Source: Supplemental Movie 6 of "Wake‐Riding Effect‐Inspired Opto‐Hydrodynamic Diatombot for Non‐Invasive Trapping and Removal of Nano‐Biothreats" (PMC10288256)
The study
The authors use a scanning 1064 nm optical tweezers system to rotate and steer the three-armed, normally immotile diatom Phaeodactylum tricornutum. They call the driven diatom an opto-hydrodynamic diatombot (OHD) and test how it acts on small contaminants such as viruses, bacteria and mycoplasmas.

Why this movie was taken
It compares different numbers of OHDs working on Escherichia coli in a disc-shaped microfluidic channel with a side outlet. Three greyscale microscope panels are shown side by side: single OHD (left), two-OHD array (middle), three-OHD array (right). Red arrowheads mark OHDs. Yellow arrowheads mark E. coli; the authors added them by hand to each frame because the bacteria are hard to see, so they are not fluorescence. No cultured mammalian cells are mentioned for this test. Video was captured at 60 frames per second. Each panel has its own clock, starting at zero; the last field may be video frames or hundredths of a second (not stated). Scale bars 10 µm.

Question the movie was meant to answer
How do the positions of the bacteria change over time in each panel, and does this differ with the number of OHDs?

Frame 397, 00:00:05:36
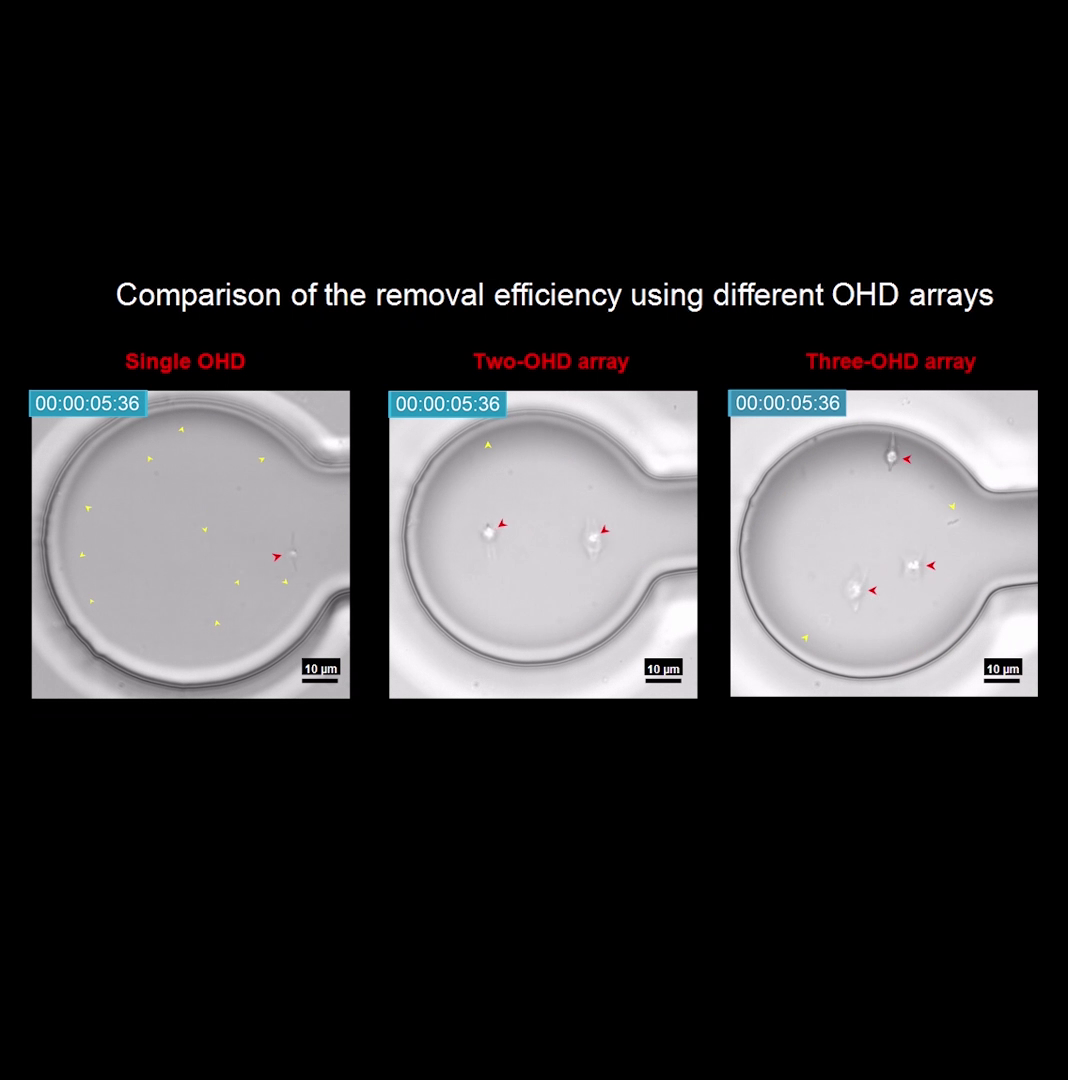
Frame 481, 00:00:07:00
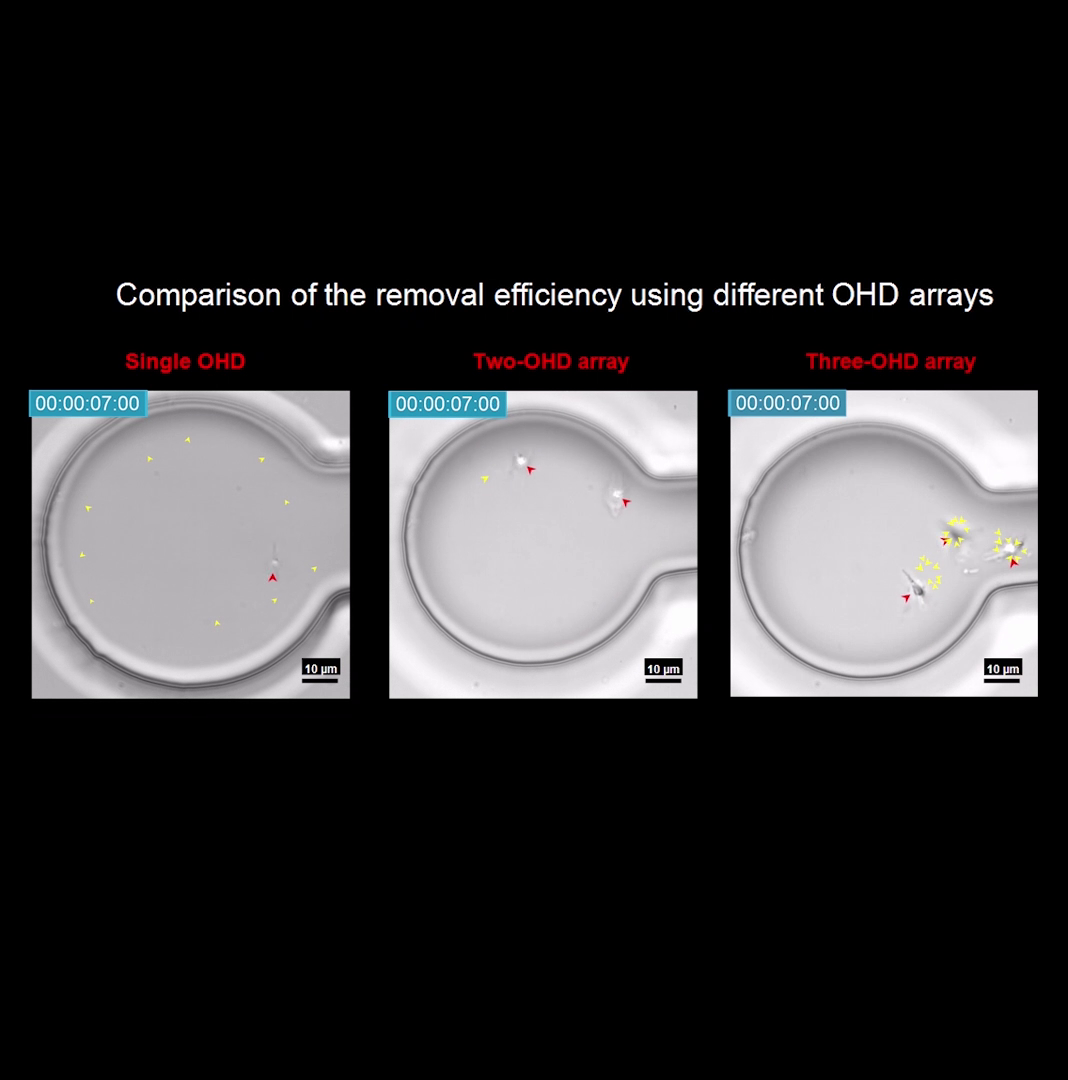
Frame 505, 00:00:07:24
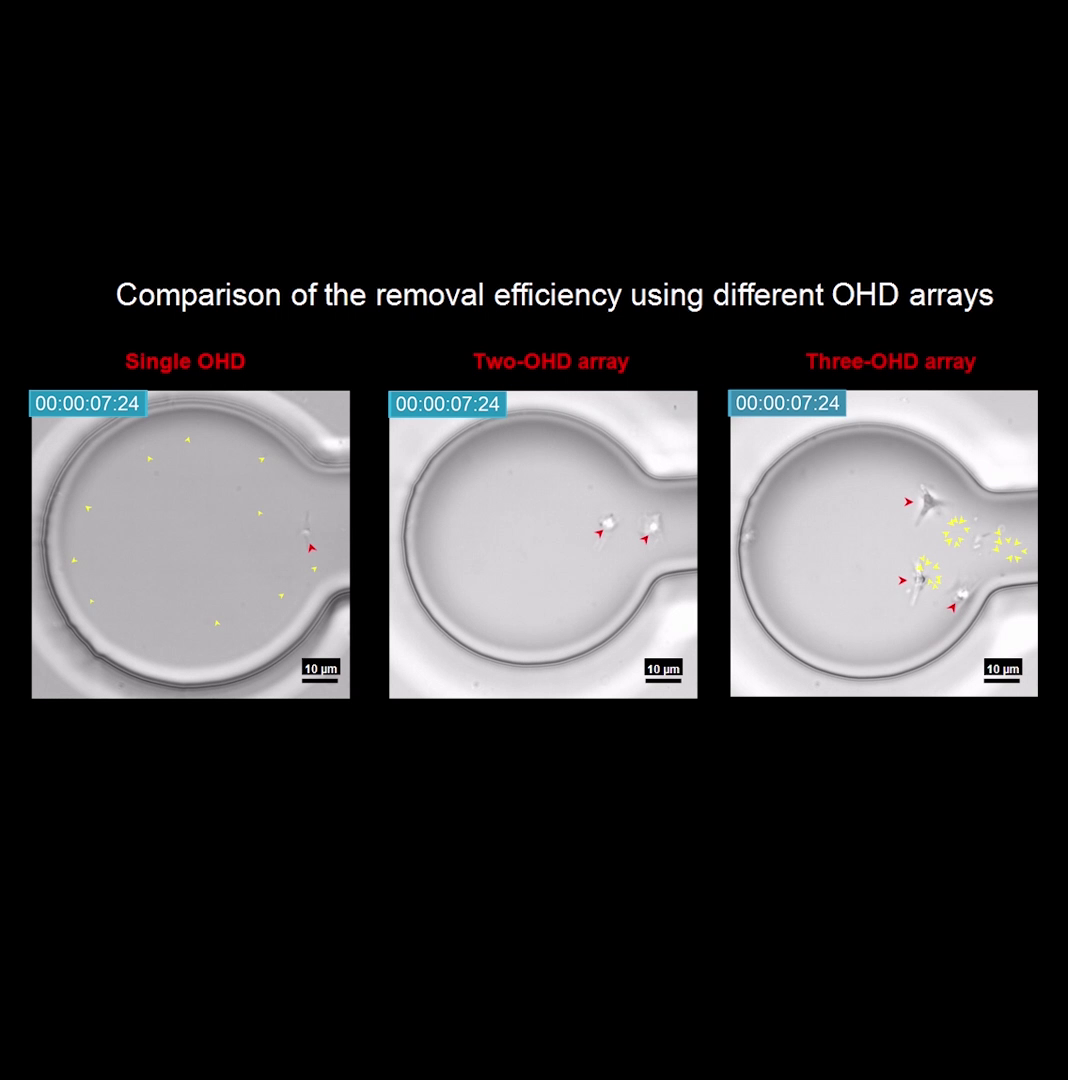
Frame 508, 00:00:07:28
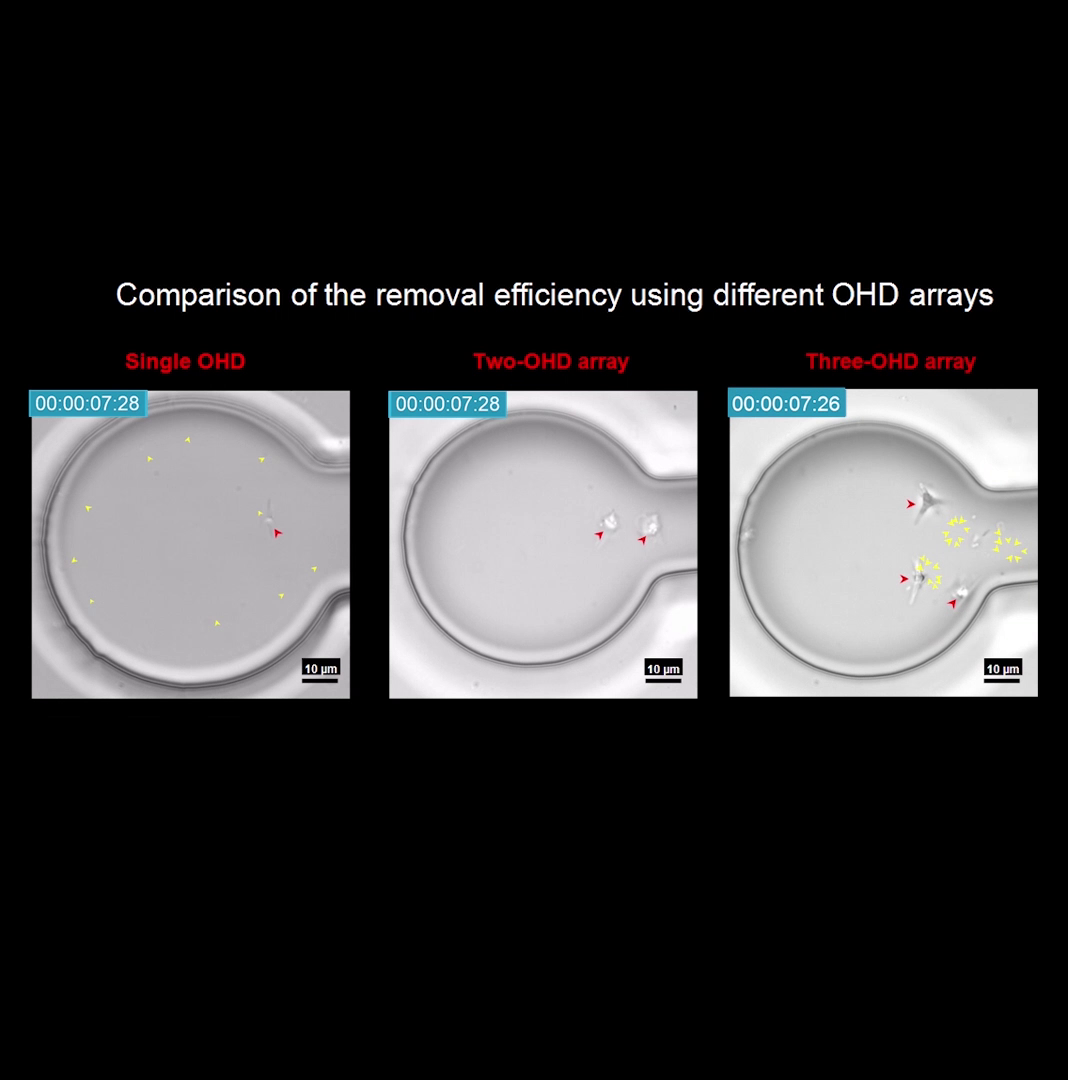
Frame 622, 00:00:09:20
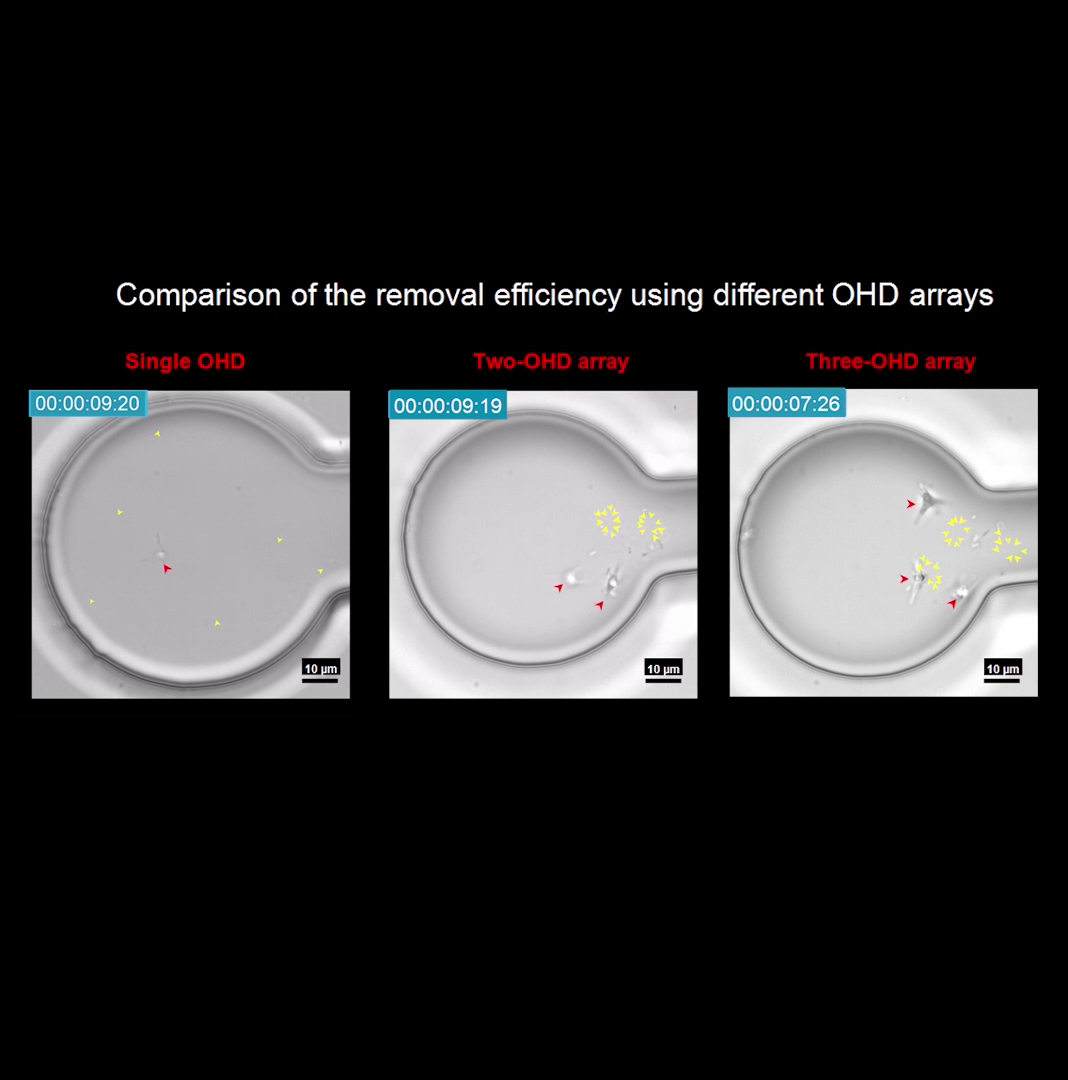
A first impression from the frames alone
Some bacteria stay put for seconds, then move when the rotor approaches. Seen: one lower bacterium's mark keeps essentially the same position from about 4.9 s to 13.1 s, then shifts about 8 µm toward the rotor. Far-wall and upper-wall marks show similar long pauses followed by steps. Known: swimming E. coli travel tens of micrometres per second, and even a non-motile free cell should diffuse a few micrometres in 8 s. Inference: many of these cells may be non-motile and resting on, or weakly stuck to, a surface, and are lifted by the rotor's shear or drawn in by the trap. Collection would then include a detachment threshold, and the assay would say little about catching actively swimming bacteria. Marks that were not updated could give the same pattern.

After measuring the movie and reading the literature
Frozen bacteria are mostly unmoved drawn markers
Some bacteria in this movie seem to sit still for seconds and then jump, but what is still is a hand-drawn arrowhead; in the one long pause where a speck can be seen at its tip, the speck jiggles and then disappears while the arrowhead stays put, and for the other 14 long pauses no matching cell was found.

Do some E. coli in the single-rotor panel sit still, perhaps stuck to a surface, until the spinning diatom reaches them? The pattern is there as drawn. The lower arrowhead holds one position for 13.4 s, then hops about 10 µm in one kept frame. Fifteen of 176 dwells last two seconds or more.

The test that would have settled it came out against my first reading. If arrowheads were routinely left behind by moving cells, fast specks should be common beside held arrowheads. Four of 49 specks travelled at least 3 µm beside one, against 3.0 expected by chance. Slow specks were over-represented: 12 against 5.8, a level reached in none of 40 rotations. So many arrowheads do point at real cells, and those cells often move little during the hold.

The arrowheads still cannot be read as cells. They are motionless to sub-pixel precision and then jump, and only about 4% of mark positions change from one kept frame to the next. The Methods describe assignment in each individual frame; hand placement of that kind should jitter even for a stuck cell. In the one long dwell of 15 with a speck at its tip, the speck wanders by up to about 2 µm and then is no longer seen, while the arrowhead stays for a further 1.5 s. That cell was not glued down.

Other movies agree. Adenoviruses cannot swim and should diffuse fast, yet four of 294 adenovirus arrowhead dwells last at least two seconds, one for 5.5 s with no movement; mycoplasma and S. aureus arrowheads do likewise. The two- and three-rotor panels have one such dwell in 765, so either the arrows were updated more often there or the fluid was stirred more.

Nothing here supports a detachment threshold. Arrowheads change more often near the rotor, but only 42 of 100 hops go toward it, and the lower arrowhead ignored the diatom at about 3 µm before moving at a similar distance later (height may differ). The supplement says particles lying on the glass are not collected. Figures S22, S23 and S14 give stills only.

Untested: the lower bacterium is not visible, and neither are the cells behind the other long dwells; whether any were stuck or able to swim is open. The nearest paper I opened, on algae detached from glass by an infrared trap (PMC7582954), shows that the idea is reasonable but not that it happens here. What remains is a caution: these arrowheads should not be used to measure motility, diffusion or adhesion.

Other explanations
1. Stuck cells lifted past a shear or trap threshold: about 10%. For: long dwells, several near walls; more changes near the rotor. Against: the lower mark ignored a pass at about 3 µm (rotor height may differ); the one visible long-dwell speck jiggles; 1 of 765 dwells of at least 2 s in the other two panels; virus marks freeze too. The supplement says particles on the glass are not collected (Fig. S10 note). No test of adhesion was possible.
2. Free but non-motile or slow cells, marked seldom: compatible with the best explanation and perhaps half the story. For: 12 slow tracks beside held marks against 5.8 by chance; median extent of the 49 tracks 1.9 µm. Against being all: marks do not jitter, and 13 of 49 tracks span at least 3 µm, though rotor flow alone could do that. Tracks are short, so swimming is unresolved.
3. Repeated video frames: excluded.
4. Linking error: unlikely for the lower mark, which is isolated for most of its dwell.

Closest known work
- PMC10288256 (source, opened): same movie; hand-assigned arrows disclosed, pauses not discussed.
- PMC7582954 (opened): nearest for the detachment idea. Dunaliella adhered to glass detach under a 1064 nm trap after a power-dependent delay. Same: infrared light frees a surface-bound cell. Differs: an alga, directly seen, no rotor, no E. coli.
- PMC7434897 (opened, one passage only): not relevant.
- PMC5082759, PMC7004390, PMC6911073 (search openings only): E. coli under shear, shear-dependent adherence, and E. coli in optical traps; none shown to treat a rotor.
Left as new: only the caution that arrowheads in these movies are not per-frame tracks.

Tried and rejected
- My first claim, that a visible speck travelled 15 µm while its own arrowheads lagged, is withdrawn as proof: such pairs are at chance level (4 against 3.0) and that speck was passing by.
- Speck presence within 13 px of long-dwell marks was no higher than at rotated positions for the lower mark (3.8% against 2.7% of frames); (250, 110) local had 27.5% against 13.2%, within the rotated range (maximum 45%). Of the seven marks checked, two near the top wall lie outside the search area and could not be tested.
- Speck vanishing at the mark tip when the mark leaves: 8% of marks over threshold against 5% of controls, synthetic spots of 4 grey levels found only 12% of the time; inconclusive. Mark sites ranked above controls (mean 0.785), possibly compression ghosts.
- Speck excess 6-9 px from marks: 5.0% against 3.1%; weak.
- A check failed and was redone as a check (injected spot of 4 grey levels recovered in 95% of frames, one synthetic track). Tracks confined to the panel's first frames were dropped as start artefacts.
- The dwell count in a check included scale-bar text and was redone in a check.

